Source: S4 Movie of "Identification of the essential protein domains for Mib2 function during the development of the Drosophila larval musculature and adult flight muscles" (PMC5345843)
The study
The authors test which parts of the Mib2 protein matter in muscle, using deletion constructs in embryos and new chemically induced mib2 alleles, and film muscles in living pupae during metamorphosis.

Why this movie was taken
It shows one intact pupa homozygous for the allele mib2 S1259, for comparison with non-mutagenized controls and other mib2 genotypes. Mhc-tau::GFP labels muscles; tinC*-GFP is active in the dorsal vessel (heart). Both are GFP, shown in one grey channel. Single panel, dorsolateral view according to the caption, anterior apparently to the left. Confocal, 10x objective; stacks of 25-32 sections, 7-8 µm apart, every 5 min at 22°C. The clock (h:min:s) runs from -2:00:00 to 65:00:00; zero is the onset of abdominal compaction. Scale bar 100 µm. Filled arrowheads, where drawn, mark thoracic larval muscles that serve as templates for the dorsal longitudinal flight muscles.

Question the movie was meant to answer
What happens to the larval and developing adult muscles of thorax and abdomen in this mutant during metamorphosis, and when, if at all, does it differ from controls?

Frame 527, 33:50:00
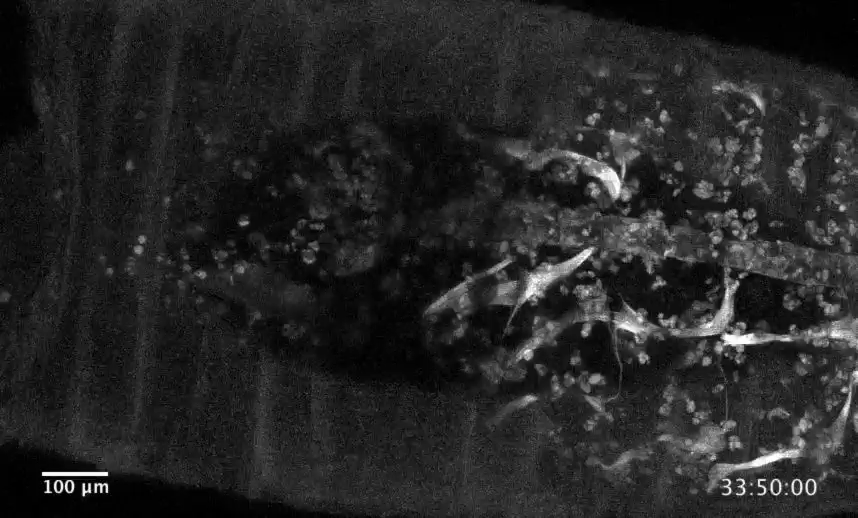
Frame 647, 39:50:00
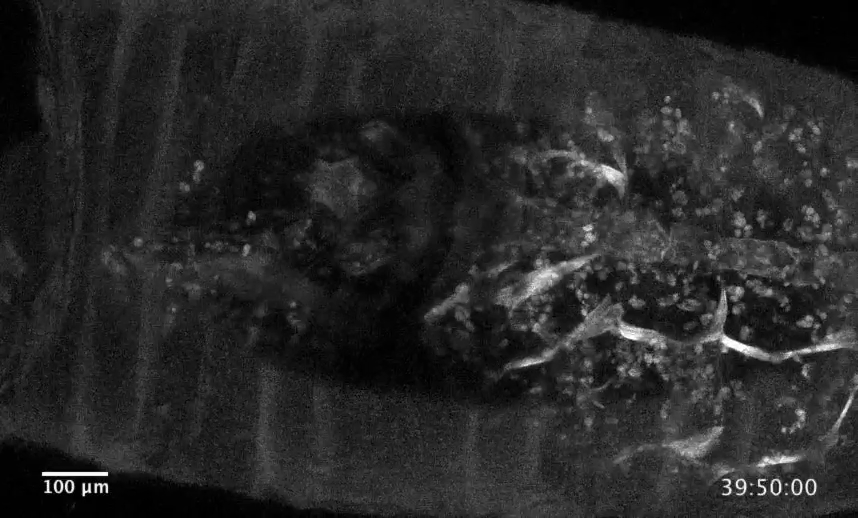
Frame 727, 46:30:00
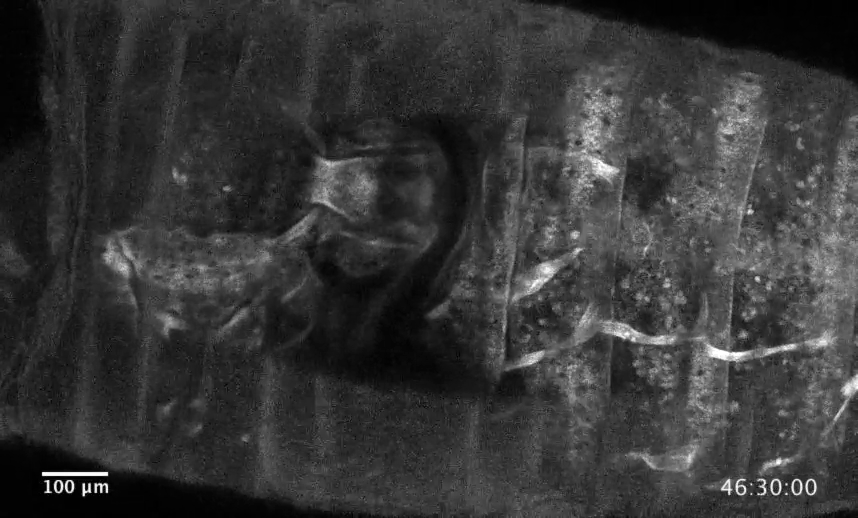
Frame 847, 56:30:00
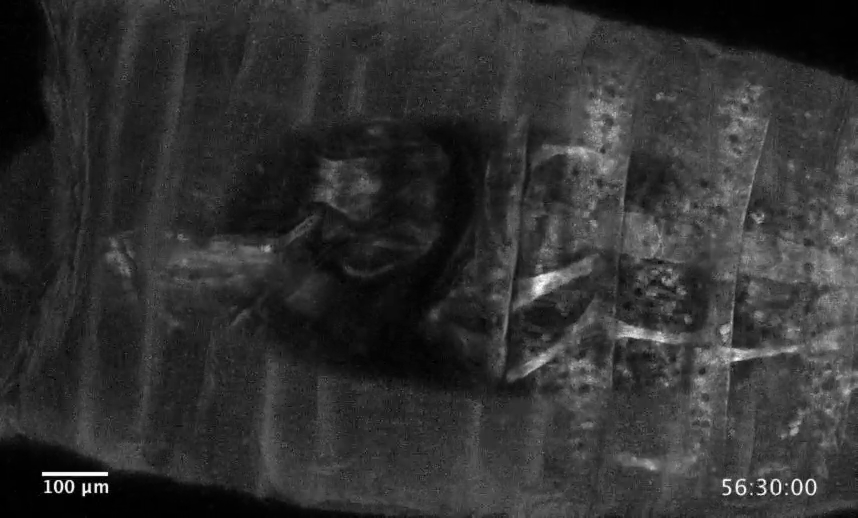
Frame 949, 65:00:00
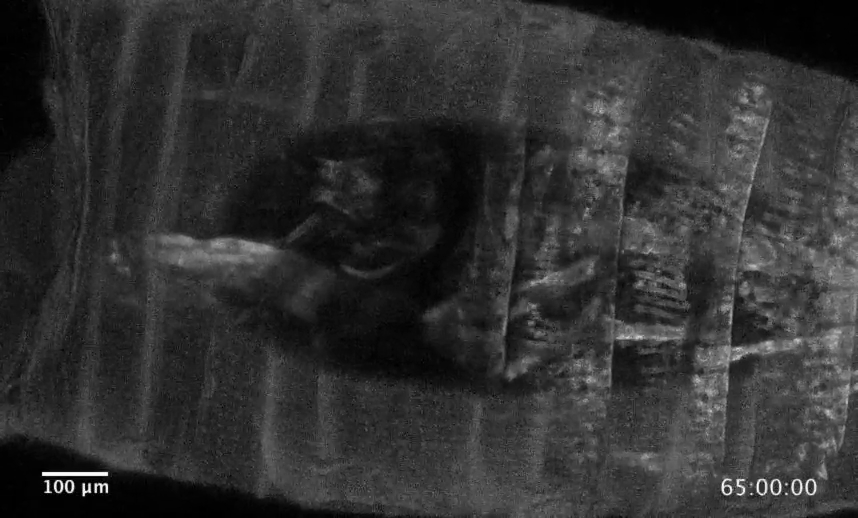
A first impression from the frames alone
The late flight-muscle bundle runs lengthwise, so it could be template-free longitudinal muscle rather than DVM. Seen: from about 56 h a streaky bundle brightens and by 62:40-65:00 runs mainly front to back for about 200 µm or more. It lies farther forward and nearer the midline than the patch marked as DVMs at 35:00. Established: DVMs run dorsoventrally and form without templates; when larval templates are ablated, longitudinal flight muscle can still form from myoblasts, with abnormal fibre number. Inference: this bundle may be a delayed, reduced DLM made de novo, which would change the conclusion that DLMs are simply absent. A DVM or jump muscle seen at a tilt, or overlying epidermis, remains possible.

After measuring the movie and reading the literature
The late "lengthwise" muscle is probably the known DVM
In this one mutant fly pupa, the bright front-to-back muscle streak seen late in the thorax most likely grows out of the patch the authors labelled as dorsoventral flight muscle, because such muscle looks lengthwise in this view even in a control, so the streak's direction is no sign of a rebuilt longitudinal muscle.

The decisive test, tracing the muscle's ends in depth or sectioning this pupa, could not be run: the movies are flat projections, and epidermal signal hides the area at about frames 665-760. Identity is therefore inferred.

Two large sets of flight muscle fill the fly thorax. Longitudinal muscles (DLMs) are built on larval templates; dorsoventral muscles (DVMs) form from scratch. In mib2 S1259 pupae the templates fall apart and the authors report DVMs only. The first reader asked whether a late bundle running front to back might be a DLM made without a template.

The bundle is real in this pupa (1 of 1, left side). Signal rises from 72.9 to 94.3 over a flat background and fibres lie within about 5° of horizontal. It does lie nearer the midline than the patch labelled DVMs at 35 h: the patch fits best when moved 15-20 px inwards. But the patch was already oblique and moving forward and inwards from 30 to 38 h, and had reached the later front-to-back position by 38 h.

Direction, the main reason for the DLM idea, does not discriminate. In control S1 the labelled DVM lies at 5.4° and the DLM at 8.1°. Adult sections show why: DVMs slant from front-top to rear-bottom. In 3 of 3 mutant pupae filmed (S4, S3, S5), a patch labelled DVMs is followed by a lengthwise streak. The paper reports no DLM in any homozygous S1259 thorax and none in P7 pupae, the latter not shown; Fig 6F shows a thin surviving DVM.

Several measurements go the other way. Fibre angle falls from 21° to 4° in S4, with similar turns in S5 and S3, while the S1 DVM does not turn. The late streak lies mostly medial to the early patch. Its offset from the midline, about 97 µm, falls between control DLM and DVM. A very few S1259 flies pass the flight test. Together these keep a small DLM, or a second fibre group, possible. In S5 a residual DLM is also possible, since 35 of 70 hemi-thoraces keep some.

Verdict: the lengthwise bundle and its inward position are confirmed; its separateness from the DVM patch is not shown, and the template-free DLM reading is not supported. Most likely (about 80%) this is the DVM the authors labelled, so the finding adds only a later description. Searches found no open report of template-free DLM in mib2 mutants, and the ablation precedent remains unchecked.

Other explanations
(a) Template-free, late, reduced DLM, alone or beside the DVM: about 10%. For: medial shift, angle change, intermediate offset, rare fliers. Against: no DLM in the sectioned S1259 adults or P7 pupae, the same streak in S3 where S1456 adults mostly lack DLMs, and the DVM looks lengthwise in control S1 too. The filmed pupa was not sectioned.
(b) Jump muscle (TDT) or another thoracic muscle: about 7%. For: a dim muscle lies beside the DVM in Fig 6D/F/H (the name TDT is my inference). Against: brightness; no direct test.
(c) Epidermis only: about 1%. It supplies the dotted strip from about 42 h, but the streak brightens while that strip fades and coherence rises.
(d) Drift, focus or display: about 1%. Nearby background is flat; puparium shift was 0, which does not test movement of the animal.
(e) Surviving template remnant: about 1% in S4. It rounds up and is lost at about 16-24 h elsewhere. In S5 it cannot be excluded: residual DLMs occur in 35 of 70 hemi-thoraces of that genotype.

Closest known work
Nearest: PMC5345843 (source, opened): labels the 35 h patch as DVM and shows by sections that S1259 adults lack DLM and keep a thin DVM; it does not follow the patch to 65 h. 
PMC3759402 (Rab11, opened at passages): reduced template-derived DLMs, de novo DVMs often absent; no template-free DLM in those passages. 
PMC4172597 (Mef2/Notch, opened at passages): states the two modes of formation. 
PMC11601212 (Antp, opened at passages): templates degenerate when no myoblasts fuse, and no flight muscle forms. 
PMC2137184: tried, not open. The template-ablation precedent for de novo DLM is from memory and unchecked.
What is left as new: only a description of how the labelled DVM patch moves forward and inwards and brightens to 65 h; no new mechanism.

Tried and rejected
Puparium registration gave exactly zero, so it cannot report movement of the animal. My first overlap (0.62 against 0.30 expected from area) had no shift control; with one, overlap is not best at zero shift, so it supports a neighbouring, shifted object rather than an identical outline. Moment angles of the patch (-10 to -12°; 10.6 to -6.3° between 30 and 38 h) disagree with the tensor (21° to 11°), probably through phagocytes and threshold; I used the tensor angle, and the centres are therefore rough. In S2 both angle fits of the DVM (72° and 34°) are unreliable, so S2 counts only by eye. The S5 late moment fit split at high threshold. Midline offset did not separate DLM from DVM. Heart peaks gave no clean midline.

